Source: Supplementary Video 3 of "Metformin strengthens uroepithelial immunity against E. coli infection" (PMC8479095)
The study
The authors treat cultured human bladder epithelial (uroepithelial) cells with the antidiabetic drug metformin and examine their innate defences against uropathogenic E. coli, including whether the cation channel TRPA1 and the AMPK pathway are involved.

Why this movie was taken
It belongs to a set of calcium recordings comparing metformin alone, the TRPA1 activator AITC alone, and AITC after pretreatment with metformin or a TRPA1 inhibitor. Here TERT-NHUC cells (telomerase-immortalised human uroepithelial cells) were pretreated with metformin (4 mM on the label) for 1 h and loaded with the calcium indicator dye Fluo-4 AM (green, brighter when calcium rises). AITC is then added to the dish, followed later by the calcium ionophore ionomycin (1 µM); on-screen labels name the drugs present. Single-panel confocal time series, 63x oil objective, 1.56 s between frames; the printed clock runs from 0 to 444.6 s. Playback is 20 frames per second. No scale bar is given.

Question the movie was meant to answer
In cells pretreated with metformin, what does intracellular calcium do when AITC is added, and how does that compare with ionomycin?

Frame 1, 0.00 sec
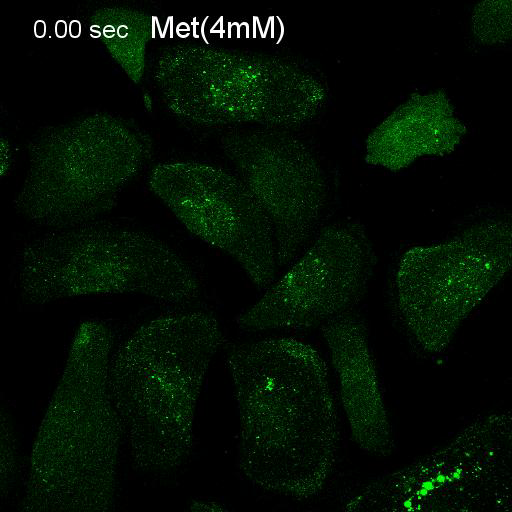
These human uroepithelial cells keep their cytosolic calcium very low, typically near 100 nM, by pumping it out across the plasma membrane and into the endoplasmic reticulum. That steep gradient lets a brief channel opening act as a signal. TRPA1 is one candidate entry route: AITC, an electrophile, modifies cysteines on the channel and opens it to cations including calcium, and calcium released from stores can add to the rise. The experiment asks whether an hour in metformin changes that response, since the drug might act on TRPA1 itself or indirectly, for example through AMPK. Ionomycin, which carries calcium across membranes without needing TRPA1, will later show whether the dye can still report a rise.

With only metformin present, the cells appear to be at rest: most show dim, diffuse Fluo-4 fluorescence, and none stands out as strongly calcium-loaded. They are spread and subconfluent, with gaps between many neighbours. The small cell with a ragged edge is brighter, but with a single-wavelength dye this could reflect more dye or a thicker cell as easily as higher calcium. The bright granules, clustered centrally in several cells, are probably dye trapped in vesicles or other organelles rather than local calcium signals. One frame cannot show whether this baseline is steady.

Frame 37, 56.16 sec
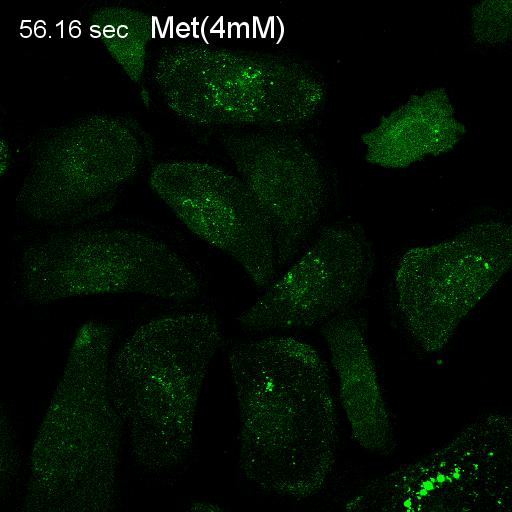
The cells hold resting calcium without any fast signal through nearly a minute in metformin alone. No cell flashes, oscillates or passes a wave, so calcium leaking in is probably being balanced by the pumps that remove it. The baseline is not perfectly flat, however: several cells drift slowly, the left oval cell dimming by about 10% while the curved cell below it brightens by about 7%. Opposite drifts in neighbours are too slow and uncoordinated for a shared calcium response, and could reflect focus or dye movement as easily as calcium. The recording does not show whether metformin altered calcium when first added, because that hour came before it.

The bright granules persist in nearly the same clusters, with only small rearrangements. Elementary calcium-release events in other cells usually fade within about a second, so this persistence supports trapped dye in organelles. The small bright cell remodels its ragged margin, pushing out a small point on one side, without an accompanying cell-wide calcium rise. This is probably ordinary actin-driven edge activity, and it suggests the cell is alive and motile.

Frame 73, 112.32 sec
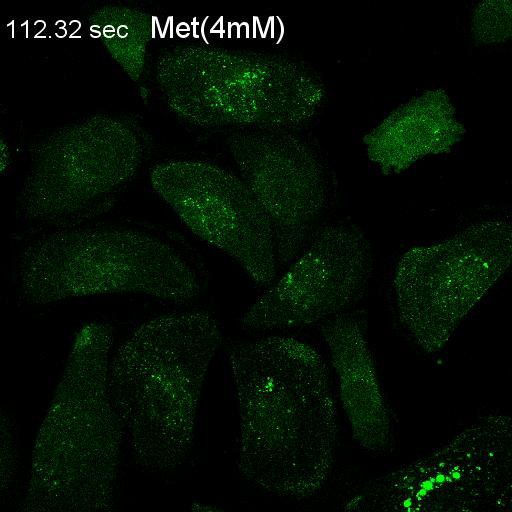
The cells remain at rest almost two minutes into the recording, with only metformin present, but slow drift continues. The curved cell on the left has brightened steadily, by about a fifth since the start, and the oval cell above it has begun to recover from its earlier dimming, while the wedge-shaped and broad lower cells fade by a few per cent. None of this is abrupt or shared across the field, and no wave passes between neighbours. Leak and pumping are probably near balance, with gradual calcium changes, dye movement or focus adding the drift. Any response to AITC must therefore be judged by its timing and its synchrony among cells, not by comparison with a single early moment.

The small, isolated cell keeps remodelling its edge: short projections grow from its lower margin over tens of seconds and are still present at the end. Its overall fluorescence does not jump as they form, so this protrusion goes on without a detectable cell-wide calcium signal. Local actin assembly probably drives it, though actin is not labelled. The granule clusters stay put in the other cells, still fitting compartmentalised dye.

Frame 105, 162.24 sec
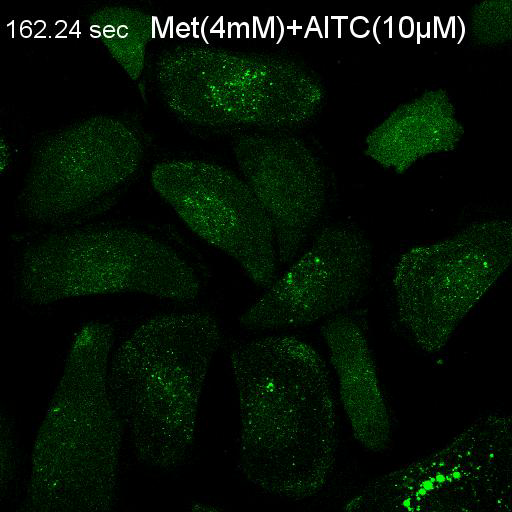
The cells have met AITC and have begun a small, nearly synchronous rise in Fluo-4. The label adds 10 µM AITC at 154 s; from about 157 to 162 s nearly every cell starts to brighten, and by 162 s most are roughly 3 to 11% above their level just before the addition. The change is too slight to stand out by eye, yet it exceeds each cell's flicker and starts within seconds in cells that do not touch, so it is not a wave passed between neighbours. A modest calcium entry through TRPA1, or release from stores, would produce this. So might a disturbance of the dish or a direct effect of AITC on the dye, although in the study's metformin-alone recording, adding metformin causes no comparable rise.

Metformin has therefore not abolished every response. Its effect can be judged only against AITC alone.

The small ragged cell has smoothed its lower margin, drawing in or merging its short projections. It was remodelling this edge before AITC, so the drug need not be the cause.

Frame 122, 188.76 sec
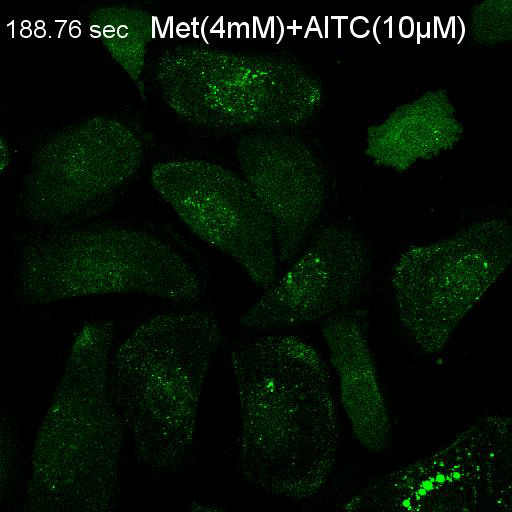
The cells complete a small, transient response to 10 µM AITC. Fluo-4 peaks in almost every cell between about 168 and 175 s, 7 to 17% above its level before AITC, and by 189 s it has fallen most or all of the way back. The rise is shared by separated cells and is strongest in the narrow cell, the left oval cell and the right cell of the central pair. If it reports calcium, a brief TRPA1 entry or store release is being cut short. Calcium-triggered desensitisation of TRPA1, known from other cells (PMC12805100), or faster pumping would fit. In the study's AITC-alone recording, 10 µM evokes a transient of similar size, about 11% in diffuse signal, so metformin has no obvious effect on the response at this low dose. A smaller transient persists there with a TRPA1 inhibitor, so part of it may not need the channel.

The small ragged cell has reversed its earlier smoothing: its concave lower flank fills out and sprouts fine teeth while sharing the small rise. The same edge remodelled before AITC, so local actin assembly probably drives it independently.

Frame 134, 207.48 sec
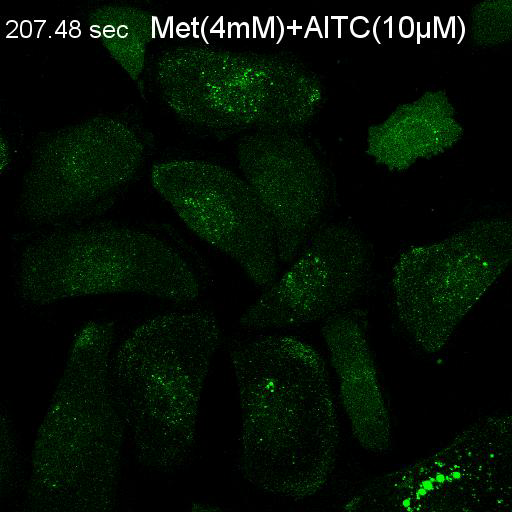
The cells finish their small AITC transient, and most sink below where they started. By 207 s, about 53 s after AITC, Fluo-4 has fallen to or under its level before the addition: the left cell of the central pair and the curved cell are about 8 to 9% below, and the long lower-left cell about 17% below, while the narrow cell is back almost exactly at its starting level. Pumps that remain more active after a calcium load could undershoot rest. Dye loss, bleaching or a slight focus shift is at least as likely, since the decline continues smoothly past baseline. No delayed riser or wave between neighbours appears, so 10 µM AITC does not start a sustained signal here.

In the upper granular cell, the bright granules shuffle slightly within a cluster that otherwise holds its place. This fits dye-filled organelles jostling or being moved over short distances, rather than calcium release sites switching on. The small ragged cell keeps its toothed margin with little net change.

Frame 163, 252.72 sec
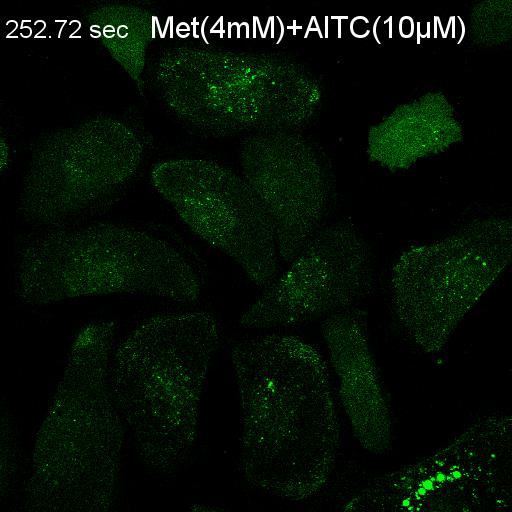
The cells give no sustained calcium signal in the continued presence of 10 µM AITC: about 98 s after the addition, Fluo-4 is lower than before AITC in most cells. The left cell of the pair and the curved cell are down by nearly a fifth and the long lower-left cell by about a quarter, whereas the small ragged cell and the large granular cell stay near or slightly above their earlier levels. This slow, uneven decline is not a calcium response of the kind TRPA1 opening would give. Dye loss or a slight focus shift probably contributes, and calcium settling below its former rest is possible. No oscillation or wave appears.

The lack of any gradual climb also suggests that AITC, a reactive compound, has not damaged the membrane enough to let calcium leak in, at least at this dose and time. The granules shift slightly but stay in their clusters, as expected for dye held in organelles. The small ragged cell keeps its fine-toothed margin with only minor reshaping.

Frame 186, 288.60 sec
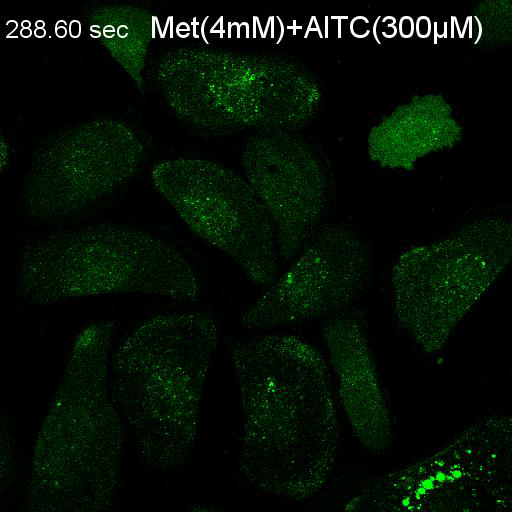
The cells begin a second small, synchronous rise after AITC is increased thirtyfold, from 10 to 300 µM. The label changes at 271 s; Fluo-4 turns upward in nearly every cell between about 276 and 288 s, and by 289 s most are roughly 5 to 18% above the level just before this dose. This reverses the slow decline that preceded it. As with the first addition, separated cells rise together, which fits a drug reaching all of them rather than a signal handed between neighbours. Modest entry through TRPA1 or release from stores is the likely calcium source, but direct effects of so much AITC on dye or membranes cannot be excluded. In many TRPA1-expressing cells this dose is strong, so the small size so far suggests limited channel activity; it is early, however.

A small, dye-excluding round spot has become distinct inside the right cell of the central pair by the end of the interval. It could be a fluid-filled vacuole forming or an existing organelle entering the focal plane, perhaps shifted by the addition; its link to AITC is unproven. The small ragged cell exchanges some fine teeth for blunter lobes while sharing the rise, by about 9%.

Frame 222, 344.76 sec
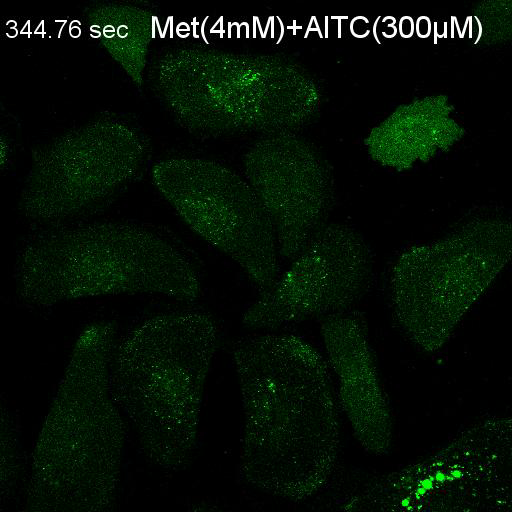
The cells peak and then partly relax after 300 µM AITC, without building a large calcium signal. Fluo-4 tops out in most cells between about 289 and 304 s, 9 to 24% above its level just before this dose, and by 345 s it has fallen back, though most cells keep a gain of some 2 to 19%. The remainder is largest in the long lower-left cell and absent in the left cell of the central pair. If this is calcium, TRPA1 is opening little, desensitising early, or supplying entry that pumps nearly match.

The study's AITC-alone recording behaves differently: by the same clock time the average signal over the cells has almost doubled, much of it in clustered perinuclear organelles that stay bright. No such organelle brightening occurs here. The comparison fits suppression by metformin, although it rests on different cells in another dish whose dye load may differ.

The dye-excluding spot in the right cell of the central pair is gone by 303 s. A vacuole may have moved out of focus or emptied; either way, it was not the start of progressive vacuolation. The small ragged cell sharpens its lobes into finer points, so its edge stays active at high AITC.

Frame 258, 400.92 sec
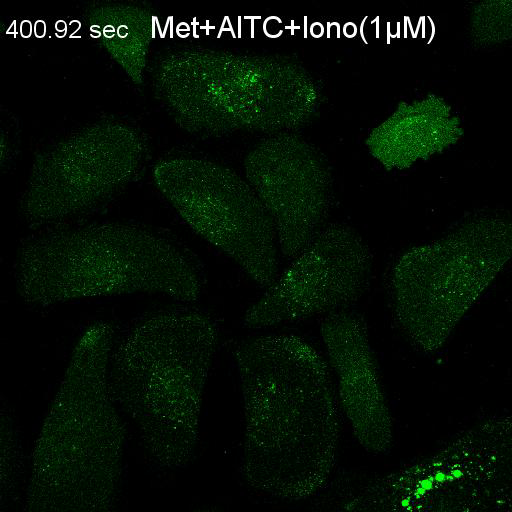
The cells have now met ionomycin, but cytosolic calcium has not clearly risen yet. Up to the addition, nearly two minutes into 300 µM AITC, diffuse Fluo-4 fluorescence stays within a few per cent of its level at 345 s, so the small AITC transient has ended and no delayed surge follows. The ionomycin label appears at 388 s, and 12 s later no cell brightens beyond flicker. Ionomycin must mix and partition into membranes before it can carry calcium in and release it from stores, and 1 µM may take tens of seconds to overwhelm the pumps. The absence of an immediate bump also suggests that adding fluid does not by itself brighten the cells, which strengthens the case that the AITC transients were real responses to AITC. Until a large rise appears, poor dye reporting could still explain why they were small.

In the small ragged cell, the oval outline around its centre sharpens again by 401 s. It probably marks the nucleus; it was visible early in the recording and blurred after 300 µM AITC, so this is a return rather than a new structure. New knobs grow from the upper margin over the same period, so the edge remains active.

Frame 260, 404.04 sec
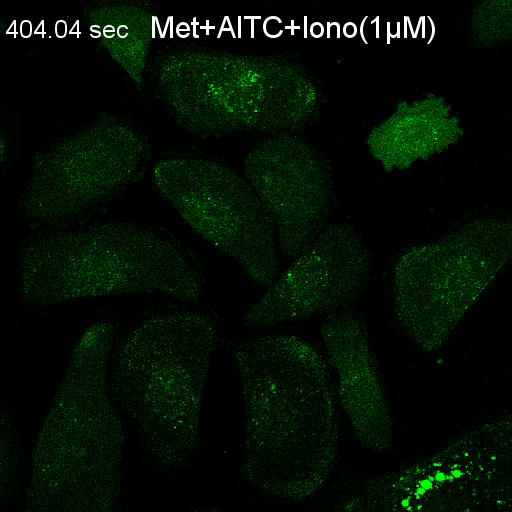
The cells stand at the threshold of their ionomycin response, about 16 s after the label appeared at 388 s. Over most of these three seconds Fluo-4 stays within flicker, but at the end the lowest cells in the field, especially the long lower-left cell and the large granular cell, brighten by a few per cent while the upper cells do not. This is too slight to see easily, yet it exceeds their flicker. If the confocal frame is scanned from top to bottom, these cells were simply imaged last, so a rise starting everywhere at the same moment would appear in them first. Ionophore reaching them first is the alternative. Until now, mixing and partitioning into membranes, with pumps and mitochondria absorbing the first calcium, probably held the signal down.

The change is still far too small to serve as a positive control for the weak AITC response. In the small ragged cell, the nuclear outline looks slightly less crisp, which noise or a slight focus shift could explain. Granule clusters keep their places, so the dye held in organelles gives no sign of being released.

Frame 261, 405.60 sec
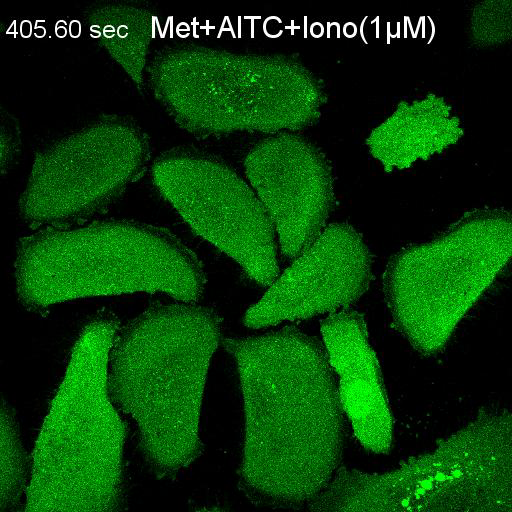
The cells now answer ionomycin: within one 1.56 s step, 17 s after the label appeared, Fluo-4 brightens across the field. Ionomycin has probably reached enough membrane to carry calcium in and empty the stores faster than pumps can clear it. The brightening is graded from top to bottom: the two top-edge cells rise least, by about a third and two thirds, while cells low in the field increase several-fold. A frame scanned downward during a rise lasting only a second or two would give exactly this pattern, so the top-edge cells were probably imaged near the start of a nearly simultaneous response. Ionophore arriving later there remains possible. Onset in separated cells argues against a wave passed between neighbours.

This supplies the missing positive control. The dye can report a large rise and calcium is available, so the small AITC transients were not limited by dye failure. It still does not single out metformin.

The narrow cell is brightest, especially in an oval that is probably its nucleus, where calcium enters through pores, though thickness and dye load also matter. Diffuse signal now swamps most granules and reveals thin, ragged margins that were probably already there, since 1.56 s is very short for so many cells to spread.

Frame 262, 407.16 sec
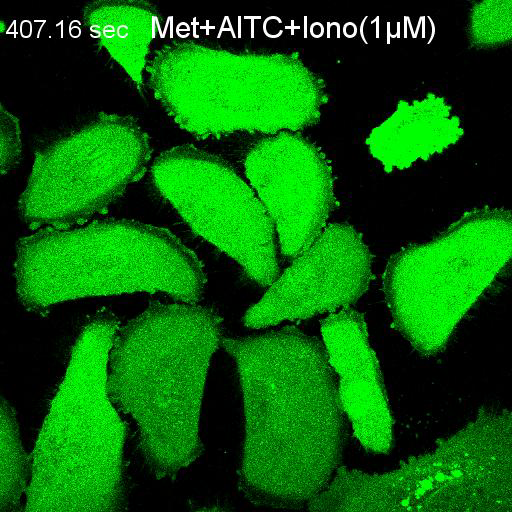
The cells carry their ionomycin calcium rise further, and the order of brightening evens out. In one 1.56 s step Fluo-4 leaps most in the top-edge cells, the upper granular cell and the central pair, which lagged a frame ago, while the two broad lower cells gain about 30% and the large granular cell at the lower right about 20%. The top-edge cells were therefore late, not unresponsive. Because the frame probably scans from top to bottom, cells imaged early in the last frame have simply had more of their rise left to show. Brightness still differs widely: the broad lower cells and the large granular cell are the dimmest, which may reflect less dye, thinner cells, emptier stores or stronger pumping.

Diffuse signal now hides the upper cell's granules and the narrow cell's nuclear oval. Several cells are near display saturation, so their peak calcium cannot be compared. Small knobs and thin fibres stand out at many margins; most are probably existing membrane projections lit by calcium-bound dye, although early calcium-driven blebbing is possible. The contrast with the small AITC transients is now unmistakable.

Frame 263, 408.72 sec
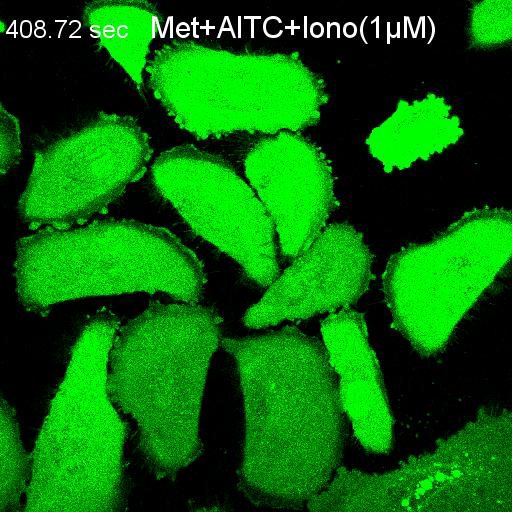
The cells are still gaining calcium, but the climb has slowed sharply after the previous step's jump. Most brighten by only about 3 to 5%, and the small ragged cell is so close to display saturation that any further rise would be hidden; the two top-edge cells, last to respond, still gain 15 to 20%. Ionophore-driven entry and store release are probably being offset increasingly by pumps and mitochondria as calcium climbs, although dye nearing its ceiling would produce the same flattening.

The two broad lower cells and the large granular cell remain much dimmer a full frame later, so scan timing alone cannot explain the difference. They slow at the same time and by the same proportion as their neighbours, which makes delayed ionophore uptake unlikely; less dye, a thinner cell or stronger clearance fits better. In the left oval cell, the inner oval, probably the nucleus, stands out slightly more evenly, consistent with calcium equilibrating through nuclear pores.

Most marginal knobs keep their positions and sizes. At the lower-left corner of the upper granular cell, the gaps between small teeth begin to fill, which may be membrane bulging or simply brighter dye.

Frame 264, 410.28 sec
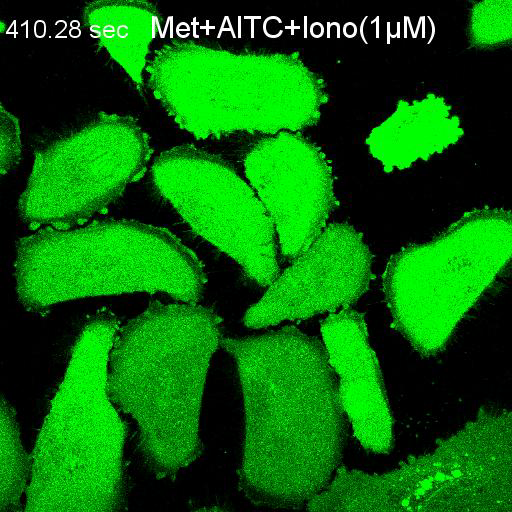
The cells have largely reached a plateau under ionomycin: over this 1.56 s step Fluo-4 changes little more than its flicker, after the steep rise of a few seconds ago. Calcium delivered by the ionophore is probably now nearly matched by pumps and mitochondrial uptake, although dye close to its ceiling or display saturation would hide further gains in the brightest cells. No cell shows a clear fall, so clearance is not yet winning.

The two broad lower cells look at most marginally brighter and remain far dimmer than the narrow cell beside them. They touch or nearly touch at one corner, yet no front crosses between them, which fits each cell being loaded by ionophore rather than by a neighbour's signal.

In the left oval cell, the probable nucleus contrasts less with the cytoplasm, so the equilibration suggested in the last note rests on a difference too small to trust. Most marginal knobs hold their size, but at the lower-left corner of the upper granular cell the small teeth continue to merge into a broader lobe, a possible local bleb.

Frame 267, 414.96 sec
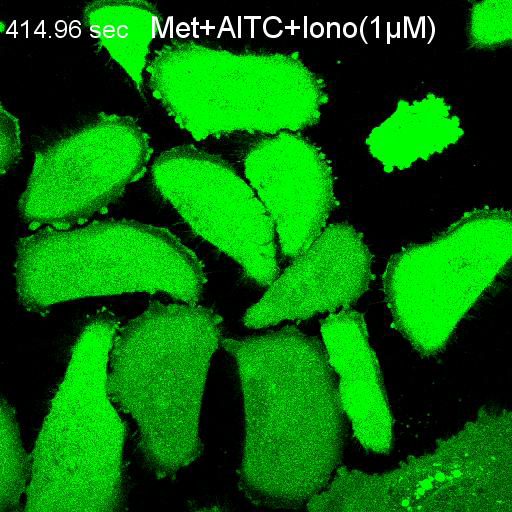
The cells hold their calcium plateau under ionomycin: over these 4.7 s, Fluo-4 neither climbs appreciably further nor clearly falls in any cell. Ionophore-driven delivery and removal are probably close to balance, although display saturation hides modest changes in the brightest cells. It is too early to separate sustained entry from emptied stores, because a store-release transient usually takes longer than this to decay.

The two broad lower cells have not caught up with their neighbours. Late ionophore uptake is therefore a weaker explanation, and less dye, a thinner cell or stronger clearance is more likely.

Near the tip of the left cell of the central pair, fine dark lines become clearer by 413 s and persist. They are probably clefts between surface folds or projections against its neighbour, perhaps revealed by a slight dimming or focus shift. At the lower-left corner of the upper granular cell, the merged teeth become one smooth, rounded lobe. High calcium can weaken the attachment of membrane to cortex in other cells, so this may be a bleb, or local spreading of the edge. Other marginal knobs hold their shape, and no cell rounds up.

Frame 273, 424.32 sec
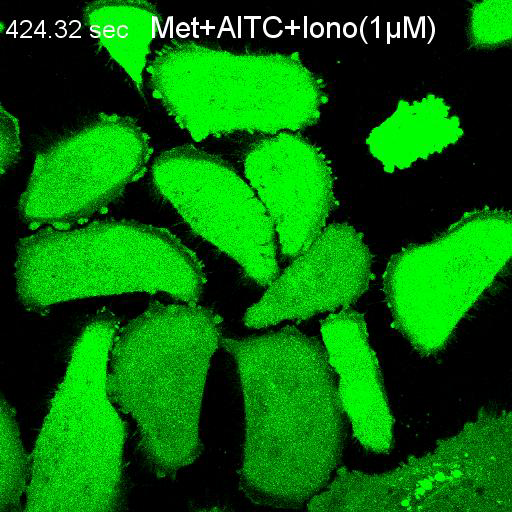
The cells sustain their calcium plateau about 19 s after the ionomycin rise began. Fluo-4 stays far above its level under AITC in every cell. The wedge-shaped cell beneath the central pair alone dims appreciably, by about 3%, so clearance may be gaining slightly there, while others, such as the left oval cell and the top-right edge cell, still creep upward. Continued delivery by the ionophore, probably including entry from the medium, is increasingly likely, because a brief release from stores alone would be expected to start declining as pumps remove it. The decay can still take tens of seconds, however, so this is not settled.

The two broad lower cells remain dimmer than the narrow cell and do not converge with it, which still favours a lasting difference in dye load, thickness or clearance. The fine dark lines at the central pair's tip persist in place, as expected for stable surface clefts. The rounded lobe at the upper granular cell's corner persists without retracting, and the other marginal knobs do not swell noticeably, so high calcium has not produced general blebbing or contraction.

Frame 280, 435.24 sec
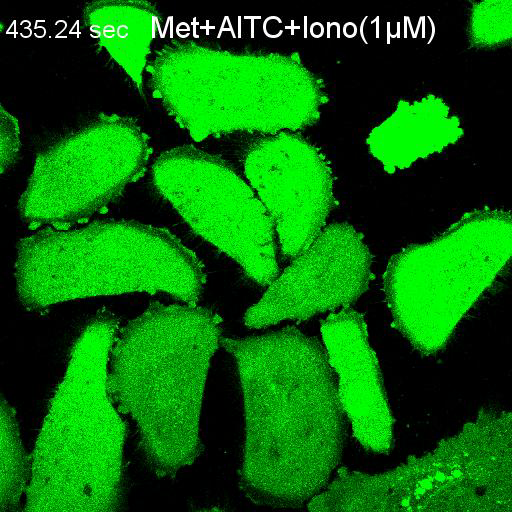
The cells still hold most of their calcium plateau about 30 s after the ionomycin rise began, but they begin to diverge. The wedge-shaped cell is now about 4% below its own plateau and the top-left edge cell is slipping slightly, whereas the left broad lower cell and the left oval cell keep creeping upward by a few per cent. Calcium delivery and clearance are therefore probably balanced a little differently in each cell. The longer the plateau lasts, the better it fits continued entry from the medium offsetting the pumps, although saturation would hide a modest fall in the brightest cells.

Small, round, dye-excluding spots become distinct late in the interval. They are clearest in the right cell of the central pair, the long lower-left cell and the large granular cell, with a smaller one in the left broad lower cell. These are probably vacuoles or swollen organelles. In other cells, sustained ionophore-driven calcium can swell mitochondria or ER, but a slight focus shift could also bring existing vesicles or lipid droplets into view, and bright cytosol makes such spots easier to see. The bright granule cluster in the large cell persists, so its organelles have not visibly lost their dye. Cell outlines and most marginal knobs barely change, giving no sign of general rounding or lysis.

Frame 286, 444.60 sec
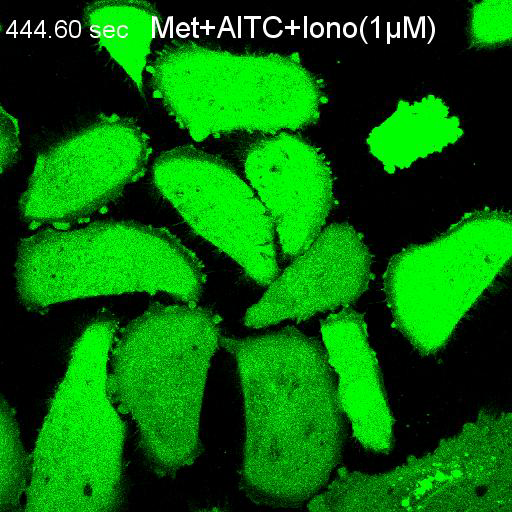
The cells end the recording still loaded with calcium, about 39 s after the ionomycin rise began. The wedge-shaped and top-left edge cells have eased by about 4 to 5% from their plateaus, while the left broad lower cell has crept up by about 6%; the rest change less. Continued entry through the ionophore probably still offsets the pumps, although saturation could hide a slow decline in the brightest cells.

The dye-excluding spots persist and become more distinct, as in the long lower-left cell and the left cell of the central pair. Irregular dark patches also stand out in the right broad lower cell. Organelle swelling or vacuole formation under sustained calcium remains plausible, but the spread across many cells also fits a small focus shift. Margins hold, without general rounding or lysis.

Overall, metformin-pretreated cells gave only small, brief rises after 10 and 300 µM AITC, a few per cent of the rise to ionomycin. In the study's AITC-alone recording, 10 µM gives a similar small transient but 300 µM a much larger, lasting rise. That fits suppression of the high-dose response by metformin, with the reservation that separate dishes are being compared.

